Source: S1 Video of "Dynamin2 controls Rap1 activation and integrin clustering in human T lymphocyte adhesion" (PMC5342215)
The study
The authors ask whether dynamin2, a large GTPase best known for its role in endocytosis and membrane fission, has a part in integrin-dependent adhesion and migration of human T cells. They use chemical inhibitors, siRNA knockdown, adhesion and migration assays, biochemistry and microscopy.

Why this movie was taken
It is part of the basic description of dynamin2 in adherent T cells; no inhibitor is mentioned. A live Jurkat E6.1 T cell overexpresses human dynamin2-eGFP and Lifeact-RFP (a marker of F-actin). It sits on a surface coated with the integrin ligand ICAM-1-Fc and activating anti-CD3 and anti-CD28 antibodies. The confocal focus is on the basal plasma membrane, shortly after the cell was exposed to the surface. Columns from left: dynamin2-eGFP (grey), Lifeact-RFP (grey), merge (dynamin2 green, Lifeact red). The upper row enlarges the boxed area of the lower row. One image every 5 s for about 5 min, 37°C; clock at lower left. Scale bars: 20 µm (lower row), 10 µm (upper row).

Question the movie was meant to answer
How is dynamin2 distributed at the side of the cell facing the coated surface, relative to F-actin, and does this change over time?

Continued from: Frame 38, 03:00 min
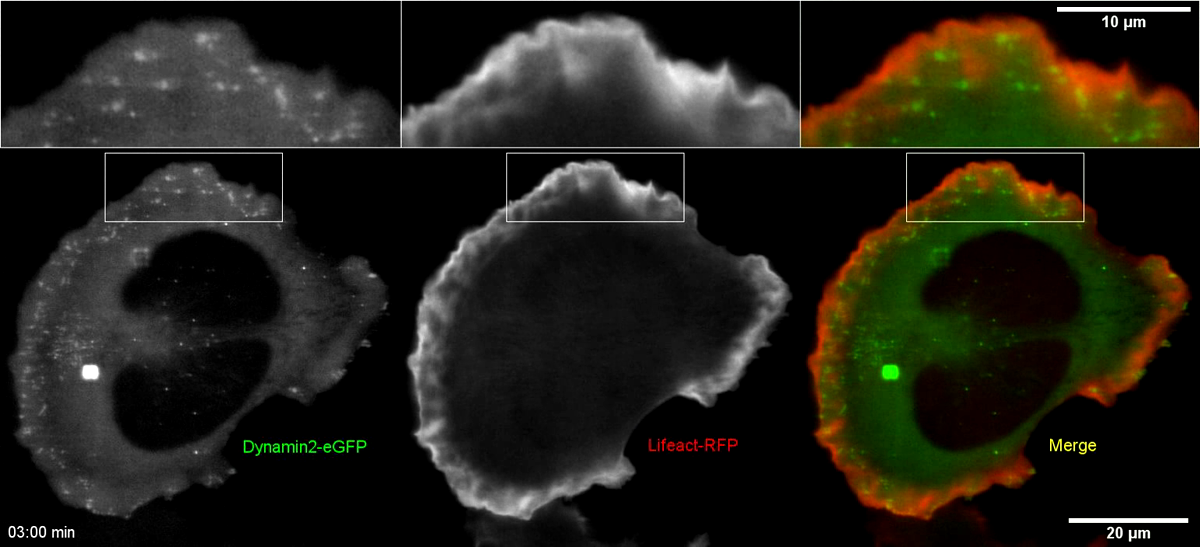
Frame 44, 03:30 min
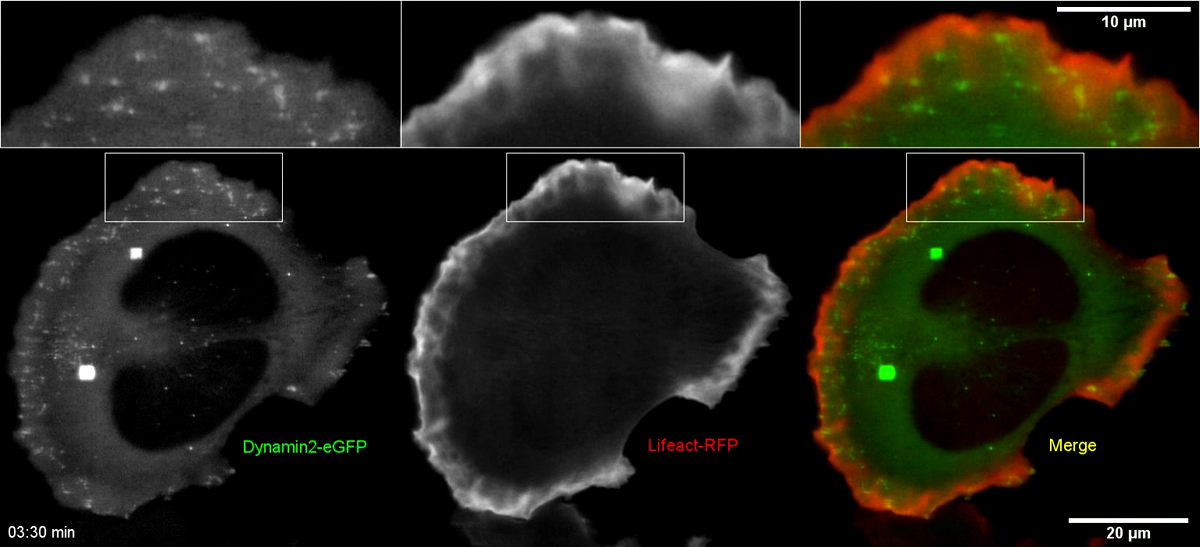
The cell pushes the shoulder outward while its dynamin2 sites stay in place. The edge there advances by roughly 0.5–0.9 µm, whereas the inner boundary of the F-actin zone scarcely moves, so the zone widens mainly outward and its Lifeact signal becomes more even. Continued assembly at the edge, with older filaments retained or slowly moving inward, is probable. Established dynamin2 puncta lie in and behind this zone without clearly moving. A further faint punctum appears in newly gained margin, about 1.5 µm behind the edge, and strengthens after F-actin has built up there, repeating the order seen in the projection. Behind the projection an F-actin-poor pocket opens, with the earlier new punctum on its border.

Along the lobe's opposite flank, the actin band breaks into inward ribs separated by F-actin-poor gaps, while the tip rib fades into a softer streak. The flank's edge also moves out by about half a micrometre or more, and one dynamin2 site there has brightened to nearly the strength of the stable sites. This is probably local spreading as well as reorganisation of ruffles or bundles.

The margin toward the pointed lobe retracts by another 0.6–0.8 µm. The projection stays pointed for the full 30 s while the rim remains crisp. Many large puncta have now lasted about 3.5 min.

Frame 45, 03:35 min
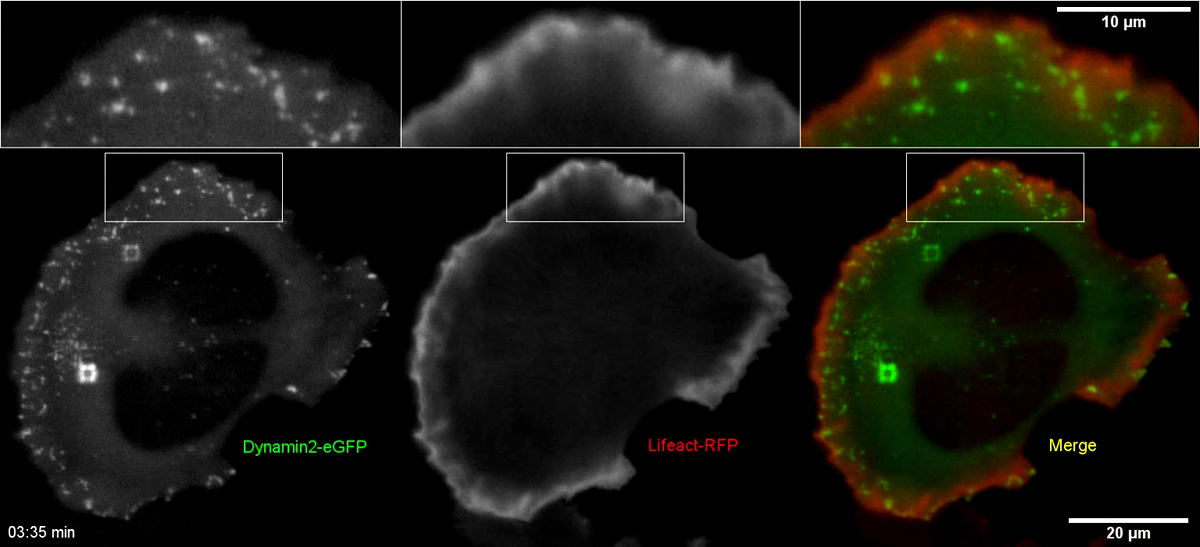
The cell keeps its footprint and its dynamin2 sites over these 5 s. Puncta sharpen around the whole periphery and in the perinuclear cytoplasm, while the F-actin rim softens everywhere. The bright dynamin2 object beside the nucleus turns from a filled square into a hollow ring, as an object above the plane would when it goes out of focus. All three changes fit focus settling onto the basal membrane better than synchronous dynamin2 recruitment with actin loss. The larger puncta in the enlarged margin reappear at the positions they held before, including the row along the shoulder.

The plane change helps to place the actin structures in depth. The shoulder projection looks blunt again as the rim softens, so its spike probably lies partly above the basal membrane, although rapid retraction of its fine tip is possible. The ribs along the lobe's flank also blur, as expected of ruffles rising off the surface. The broad actin zone behind the shoulder remains, dimmer, with dynamin2 puncta still within it, so that overlap probably extends to the contact face.

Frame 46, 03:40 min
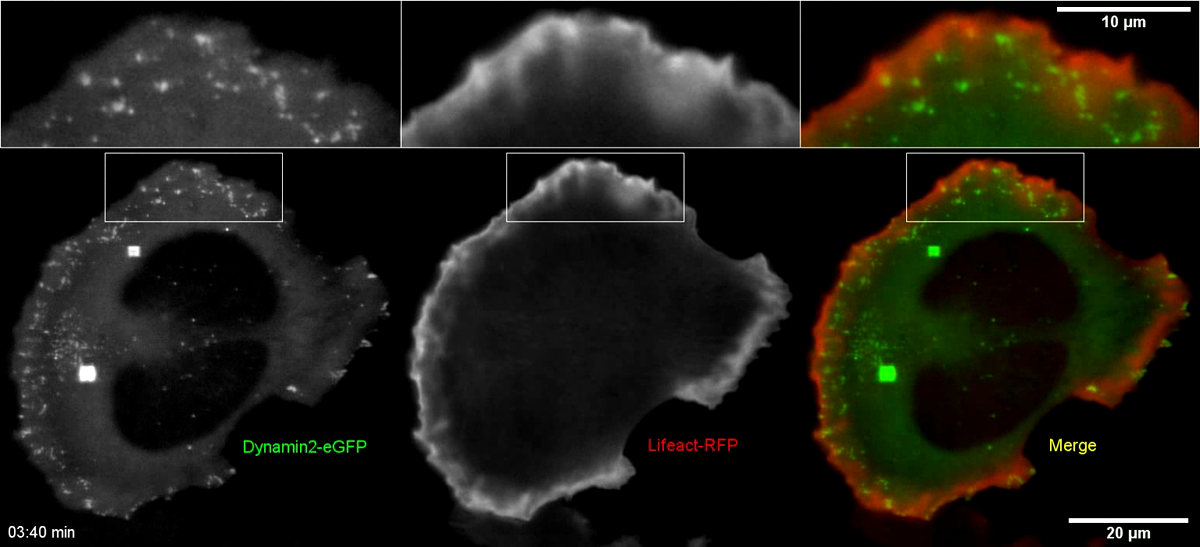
The cell keeps its footprint and most of its dynamin2 sites over these 5 s. The F-actin rim crispens around the whole margin, while many puncta dim slightly against brighter cytoplasmic dynamin2, the reverse of the previous step. This again fits the focus rising slightly above the basal membrane better than an actin burst coupled to dynamin2 release.

The shoulder projection regains its point at the same place. Retraction and regrowth of the tip within 10 s is possible, but its return with the crisper rim makes the rapid retraction I allowed at 03:35 less likely and supports a spike lying partly above the contact face. Ribs along the lobe's flank also reappear where they were, so those actin structures probably persisted throughout.

The puncta row at the shoulder stays within the broad actin zone, its elongated cluster looking more beaded and weaker; one interval cannot separate local remodelling from defocus. The spike's tip still lacks a clear punctum.

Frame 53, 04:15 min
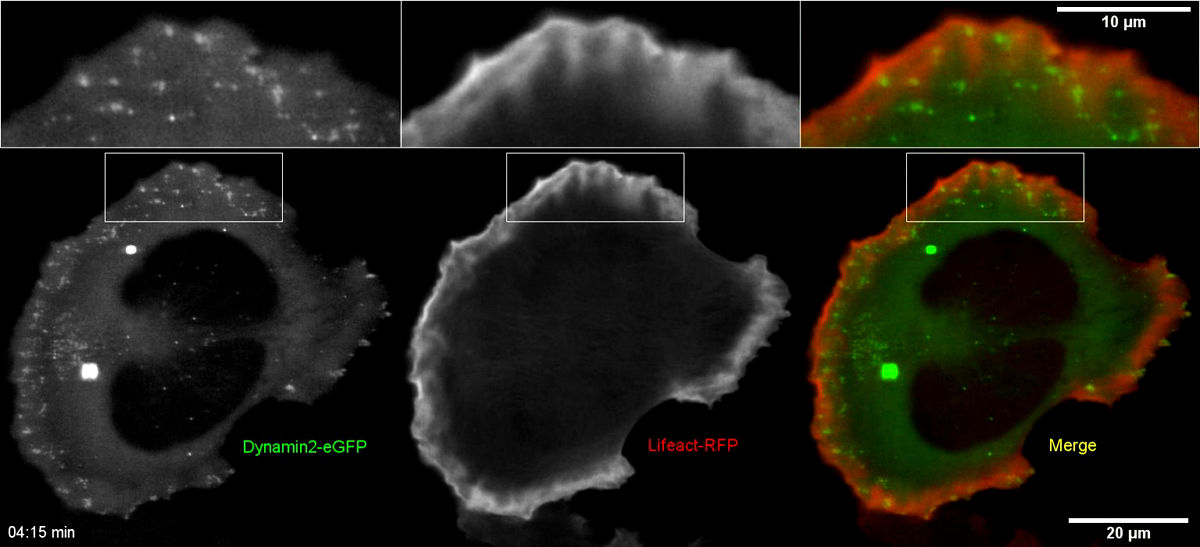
The cell lets the actin behind the shoulder thin out while most of its dynamin2 sites stay in place. The broad Lifeact zone there, bright until about 03:55, fades into a patchier band, and the F-actin-poor gap beside it sharpens. Filament turnover or inward loss outpacing new Arp2/3-driven assembly is a probable cause. The spike is blunt by 04:15 without retracting: its tip ends about 0.4 µm farther out, while the edges on either side advance more, by up to about 1.5 µm in the remaining notch. The advancing margin has therefore absorbed it. The margin toward the pointed lobe retracts by another 0.5–0.6 µm.

Around the lobe's tip, actin becomes more clearly divided into inward ribs, probably bundles or ruffles, with little change in the edge.

Many large puncta behind the lobe's flank have now lasted over 4 min, but one large assembly nearer the edge loses more than half its contrast, while a site farther along the flank becomes one of the strongest. Dynamin2 sites thus turn over individually. Shoulder puncta look fewer and weaker, which could reflect local turnover or defocus, but several remain as actin thins. Deeper in the lobe, a compact dynamin2 spot appears from 03:50 and shifts between frames, probably a mobile vesicle.

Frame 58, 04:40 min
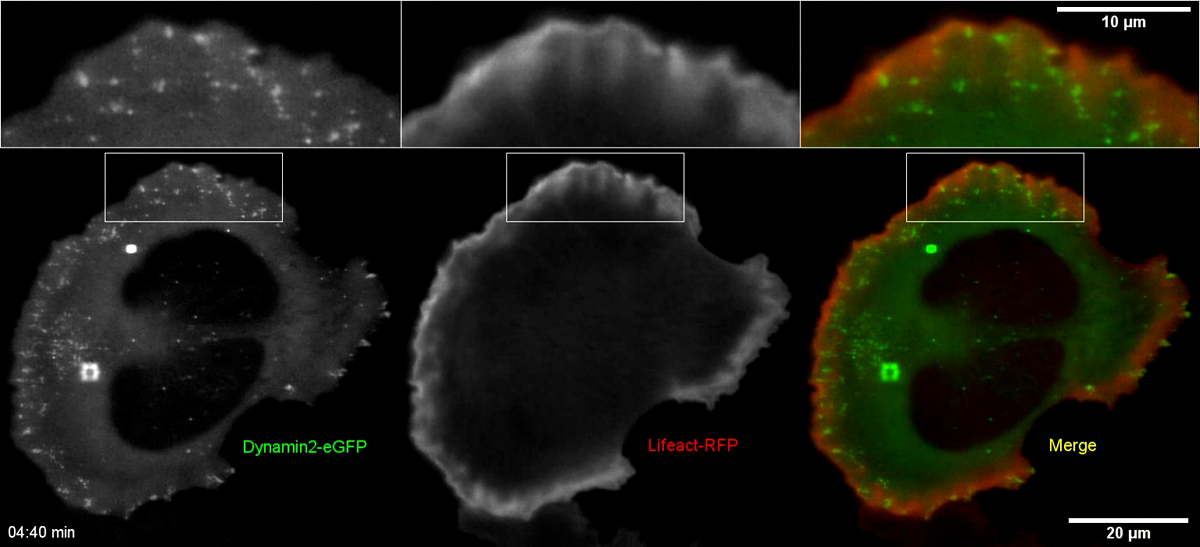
The cell keeps its main dynamin2 sites while remodelling the actin along the shoulder only modestly. The margin between the lobe's tip and the notch becomes more scalloped, with small F-actin-rich points separated by shallow dips. Uneven local polymerisation and retraction are probable, since the edge changes are only a few tenths of a micrometre. Where the lobe meets the shoulder, an F-actin-poor pocket under 1 µm across deepens just behind the edge. Older dynamin2 puncta line its inner side, and a new one brightens on its outer lip. This could be a membrane fold or a small gap in adhesion; dynamin2 may gather on its curved rim, but that is a guess. The F-actin-poor gap behind the shoulder and the inward ribs at the lobe's tip both persist, so this partitioned actin band is more than a momentary fold. The margin toward the pointed lobe now retracts more slowly, by about 0.3 µm.

In the last 5 s, F-actin softens around the whole rim as puncta sharpen around the whole periphery, again fitting focus settling onto the basal membrane. The shoulder puncta stand out once more in their familiar arc, so the weakening I noted at 04:15 was probably mostly defocus rather than turnover. Many dynamin2 assemblies have now outlasted about 4 min 40 s of changing actin, which favours stable membrane-associated sites over single scission events.

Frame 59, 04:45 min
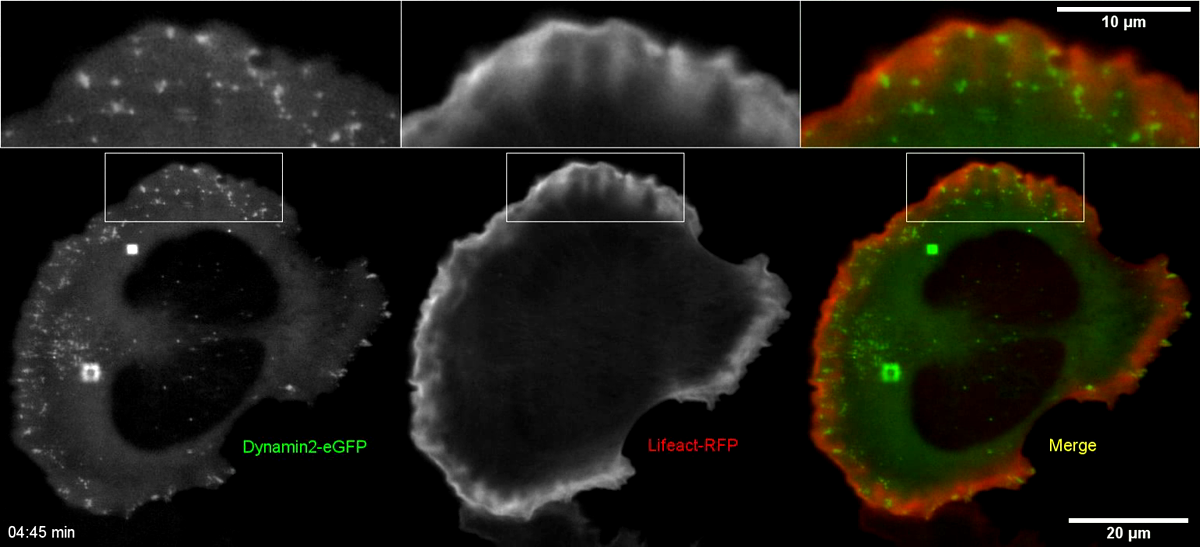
The cell keeps its footprint and its main dynamin2 sites over these 5 s. F-actin crispens around the whole rim, including outside the enlarged lobe, and many peripheral puncta dim slightly. This again fits a small focus rise better than a cell-wide burst of polymerisation. The ribs at the lobe's tip and the F-actin-poor gap behind the shoulder regain contrast at the same positions, so those structures probably persisted through the softer frame. The scalloped dips along the shoulder look deeper, but sharper focus could account for that. The small pocket where lobe meets shoulder remains, with dynamin2 still on its lip and inner side.

The larger puncta behind the lobe's flank and in the shoulder arc stay in register, with no shared inward shift, and remain fairly distinct. Deeper in the lobe, a faint dynamin2 signal takes the form of short parallel streaks. Similar streaks or squares have alternated with a compact spot in this area and near the shoulder since 02:20, so this is probably a mobile vesicle lying out of the focal plane, distinct from the stable sites at the membrane.

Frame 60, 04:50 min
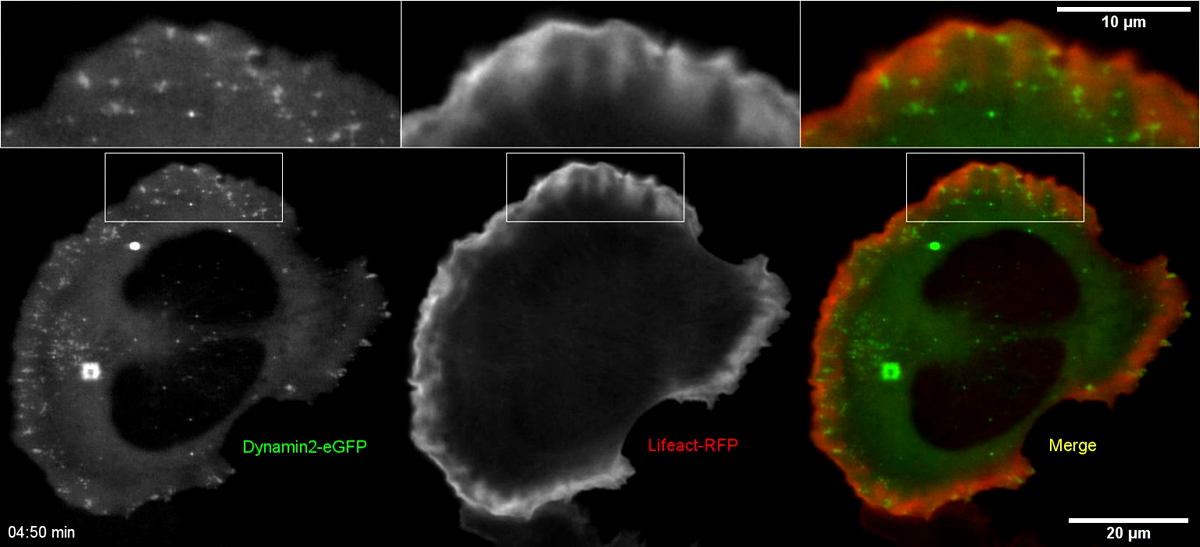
The cell keeps its actin rim and peripheral dynamin2 sites almost unchanged over these 5 s, while a few dynamin2 structures deeper in the cytoplasm behave differently. Where the faint parallel streaks lay in the lobe, a compact bright spot now stands at nearly the same place. This repeats the earlier alternation and fits a dynamin2-bearing vesicle returning to focus, so the idea of a mobile pool gains support. A newly arrived vesicle remains possible.

The squarish object beside the nucleus shrinks again to a compact, rounded spot, as it has been for most of the time since 04:05, and shifts by roughly half a micrometre. Across the movie it has gone from hollow ring to filled square to spot, which fits a single bright, mobile dynamin2-rich body whose outline depends on its height relative to the plane. It could be a large endosome or an overexpression aggregate.

Peripheral puncta dim slightly as cytoplasmic dynamin2 brightens, which again fits a small focus rise. The larger ones stay in register beside the persistent actin ribs, with no shared inward shift.

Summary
ICAM-1 and the anti-CD3/anti-CD28 antibodies engage LFA-1 and the T cell receptor complex. In T cells generally, these drive actin assembly and adhesion, so this Jurkat cell was already widely spread at 00:00, with a ruffled F-actin rim, an F-actin-poor centre and dynamin2 puncta concentrated peripherally.

From about 00:40 the cell filled the notch beside the enlarged lobe, by roughly 2–5 µm by 04:50. Over the same time the neighbouring margin, toward the pointed lobe, retracted by up to about 5 µm. Its F-actin fell from about 0.8 to 0.2 of the level in the broad rim elsewhere, most of it by 01:55, and most of its dynamin2 puncta disappeared. The cell therefore exchanged one margin for another rather than spreading further.

About three quarters of the prominent dynamin2 sites present in the enlarged margin at 00:00 could be followed to 04:40, with a median shift of only about 0.3 µm. Others were lost, and new ones formed in the advancing margin. Repeated dimming of all puncta with brightening of the rim reflected focus.

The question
The movie answers this largely. Dynamin2 at the contact face is diffuse plus punctate, with puncta most frequent about 2–6 µm from the edge, within and just behind the F-actin rim (00:00, 00:40, 03:40). It overlaps the actin-rich zone without copying it: the outermost, newest actin is often dynamin2-poor, and some puncta lie inward of the rim. This zonal relation lasts throughout. Individual sites change slowly: most remain, the retracting margin loses them, and in the filled notch new sites form about 1–2 µm behind the edge. In the projection, F-actin peaked near 02:15 and dynamin2 near 02:50, and a second site nearby followed the same order. Elsewhere actin gains brought no matching dynamin2 gain. Focus shifts, overexpression and 5 s sampling limit judgement of turnover. One cell without adhesion or endocytic markers cannot reveal function, and initial spreading was not recorded.

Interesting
1. The cell gains one margin while losing its neighbour, and the retracting margin loses both its F-actin rim and most dynamin2 puncta. Adhesion or tension may be redistributing as the cell begins to polarise. The shape change is clear; the cause is a guess. Imaging LFA-1 or talin with TIRF, with and without Arp2/3 or myosin II inhibition, would test it.

2. Most dynamin2 sites stay fixed while F-actin features at the lobe's tip move inward at about 0.03 µm/s, and new sites appear after actin has built up. They may be clathrin plaques, which contain dynamin2 and adhesion proteins in other cells (PMC5511353), or other adhesion-linked assemblies. I am confident about persistence, less about the order, which rests on two sites, and not about identity. Endogenously tagged dynamin2 imaged with clathrin and talin, plus FRAP, would separate stable structures from sites that exchange molecules or are reused.

3. The cell is about 60 µm across by the scale bar, unusually large for a Jurkat cell, and has two large dynamin2-poor regions resembling nuclei. It may be binucleate after failed cytokinesis; in other cells, compounds that inhibit dynamin block the final abscission and leave binucleate cells (PMC3142233). A lobed nucleus or chance is possible. Confidence is low. DNA staining and counting binucleate cells across dynamin2-eGFP expression levels, against eGFP controls, would test it.

